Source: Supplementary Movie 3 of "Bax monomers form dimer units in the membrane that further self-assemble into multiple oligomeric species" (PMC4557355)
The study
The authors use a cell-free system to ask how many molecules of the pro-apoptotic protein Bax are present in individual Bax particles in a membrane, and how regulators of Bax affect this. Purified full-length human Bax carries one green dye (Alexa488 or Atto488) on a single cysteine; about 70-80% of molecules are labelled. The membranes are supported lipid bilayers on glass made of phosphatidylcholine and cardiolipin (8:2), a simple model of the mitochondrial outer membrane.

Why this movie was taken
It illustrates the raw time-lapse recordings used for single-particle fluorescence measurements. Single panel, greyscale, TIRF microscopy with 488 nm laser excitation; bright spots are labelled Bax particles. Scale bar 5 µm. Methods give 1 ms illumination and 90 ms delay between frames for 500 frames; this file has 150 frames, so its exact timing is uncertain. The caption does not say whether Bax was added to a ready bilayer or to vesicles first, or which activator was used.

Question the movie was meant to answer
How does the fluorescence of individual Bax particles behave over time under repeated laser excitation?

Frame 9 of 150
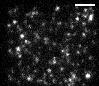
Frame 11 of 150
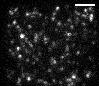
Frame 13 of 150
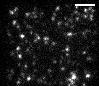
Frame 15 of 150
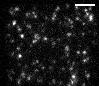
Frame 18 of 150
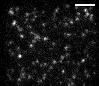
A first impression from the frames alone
A bright Bax assembly swings as a whole from bright to faint and back in a few exposures. Seen: this is among the brightest objects in frames 2-9. It dims by frame 11, is brighter at 13, faint around 18-21, bright again at 23-27 and weak at 30, all at one place, while other particles do not follow it. Established: if a particle holds many dyes that blink independently, their fluctuations should average out, so near-complete loss and return is unlikely. Inference: either few emitters are active, or something shared controls the light. That could be dye-dye quenching or a shared photo-induced trap in a dense assembly, or a loosely attached vesicle or membrane patch moving in the evanescent field. This weakens my early reading that brightness meant many steadily emitting dyes. A shared swing would directly corrupt counting by brightness.

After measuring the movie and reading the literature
One bright Bax spot fades and partly returns
One bright cluster of the cell-death protein Bax fades almost completely, regains about half its light for a few exposures and fades again, which ordinary blinking of its separate dye labels can explain, although one compressed recording cannot prove it.

Bax forms clusters in the mitochondrial outer membrane, and this paper counts molecules per cluster from attached dyes. The first reader saw one bright cluster fade, return and fade, and suggested that its dyes were controlled together or that the object moved.

What cannot be tested comes first: there is no raw file, sparse labelling, lipid marker or change of illumination, so the cause remains inferred.

What is seen is one event in one of 54 sites. The signal falls from about 4,600 units in frame 2 to 400 in frame 20, rises to 2,500 in frame 26 and is below 1,000 by frame 29. Scaled to isolated late flashes, that is seven to nine active dyes, then one, three or four, and one. It recovers half or less, in one-frame rises no larger than 1.3 dyes. Other sites do not move in time with it. Smaller returns are common: 25 of 53 other sites go dark and regain at least 1.5 dyes, but none repeats this size.

Must the dyes act together? Independent blinking and bleaching produces such an event in 6 to 39% of simulated particles, and adding real traces from other sites produces it in 4 to 5%. One in 54 is therefore no surprise. One test went the other way: with a shared off-period at the observed time, 52 to 74% of simulated particles show the event, against 10 to 30% without. In contrast, the rebound size and largest rise are nearer independence, though neither model reproduces such small rises well, perhaps because compression smooths time. Taken together, the pixels do not decide. I favour independence, about 75%, because it needs nothing new and single-dye flashes recur at this spot. I give a shared dark state about 8%.

A moving vesicle is unlikely, since position and width are unchanged in the rebound, but vertical motion is not excluded. New Bax landing is possible if free Bax was present; the dense field resembles Figure 2c. Repeated returns to one spot argue against it. Movie 2 shows returns in 10 of 44 sites, confounded by fusion.

The paper treats bleaching as stepwise and, in the passages searched, does not discuss returns, though Figure 3e plots spikes after the last step. Supplementary Figure 4 argues against static quenching only. That dark dyes bias counting is already in print (PMC9302895). What remains is a vivid single example of a known caution, and no demonstrated collective process in Bax.

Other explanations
1) Shared dark state or dye-dye quenching (about 8%). For: a check event rate above; largest return in the field. Against: return only half and graded; step and rebound sizes nearer independence; Supp. Fig. 4 shows equal step size for 1-6 dyes, which speaks against static quenching but does not test a transient shared trap.
2) New labelled Bax landing at the spot (about 7%). For: the caption does not name the preparation; Fig. 2c, Bax added to a finished bilayer, looks similarly dense to this movie, and such a sample could have free Bax. Against: repeated returns within a fraction of a pixel; in that preparation Bax is mostly monomeric (Fig. 2e), so several would have to land together. In proteoliposome samples the paper finds no free Bax (Supp. Fig. 7).
3) Vesicle or patch moving in the evanescent field (about 6%). For: Movie 2 spots fluctuate on arrival. Against: position and width unchanged in the rebound; washing described. Purely axial motion not excluded.
4) Laser, focus or compression (about 4%). Against: no correlation with other sites. But background pixels are correlated in time (lag-1 0.29 late; 0.52 early, including real static spots), so the smooth shape may be partly compression.

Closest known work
Nearest: PMC9302895 (opened), Bayesian counting of dyes in a diffraction-limited spot, with bright, dark and bleached states; methods without a dark state undercount by over 40% when dyes start dark. Same: clusters whose dyes go dark and return, biasing counts. Differs: not Bax; no test of shared switching found in passages read. Left as new: only the example itself, in a Bax particle. PMC9921631 (opened): counting mutually independent blinking dyes from intensity traces, Alexa 647 in switching buffer. PMC10821931 (opened): rhodamine blinking with dispersed dark periods, single dyes. PMC7910429 (opened): exciton annihilation among dyes on DNA origami, by photon statistics; a kind of coupling the shared-switch rival would need, but not slow swings. PMC8336786 (opened): amyloid step counting with a dye chosen to reduce blinking. PMC8901441, PMC9607731: seen in search only.

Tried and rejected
Clipping as cause of the dip: rejected. Lamp or focus: no correlation once the object is left out; the 0.48 reported first was inflated by including it. Lateral movement: clear-spot fits mostly within 0.3 px; the displaced f18-20 centroid comes from a faint neighbour. The first gate control (5.3 gated, 3.0 independent, 2.5 seen) put the gate too early, at about f9-13, when more dyes are on, which was unfair to the shared-switch rival; repeated at f17-20 in a check, where the event rate favours sharing. Brightness-matched single sites: only one other is bright enough, so sums were used. Movie 2 as a clean control: rejected.

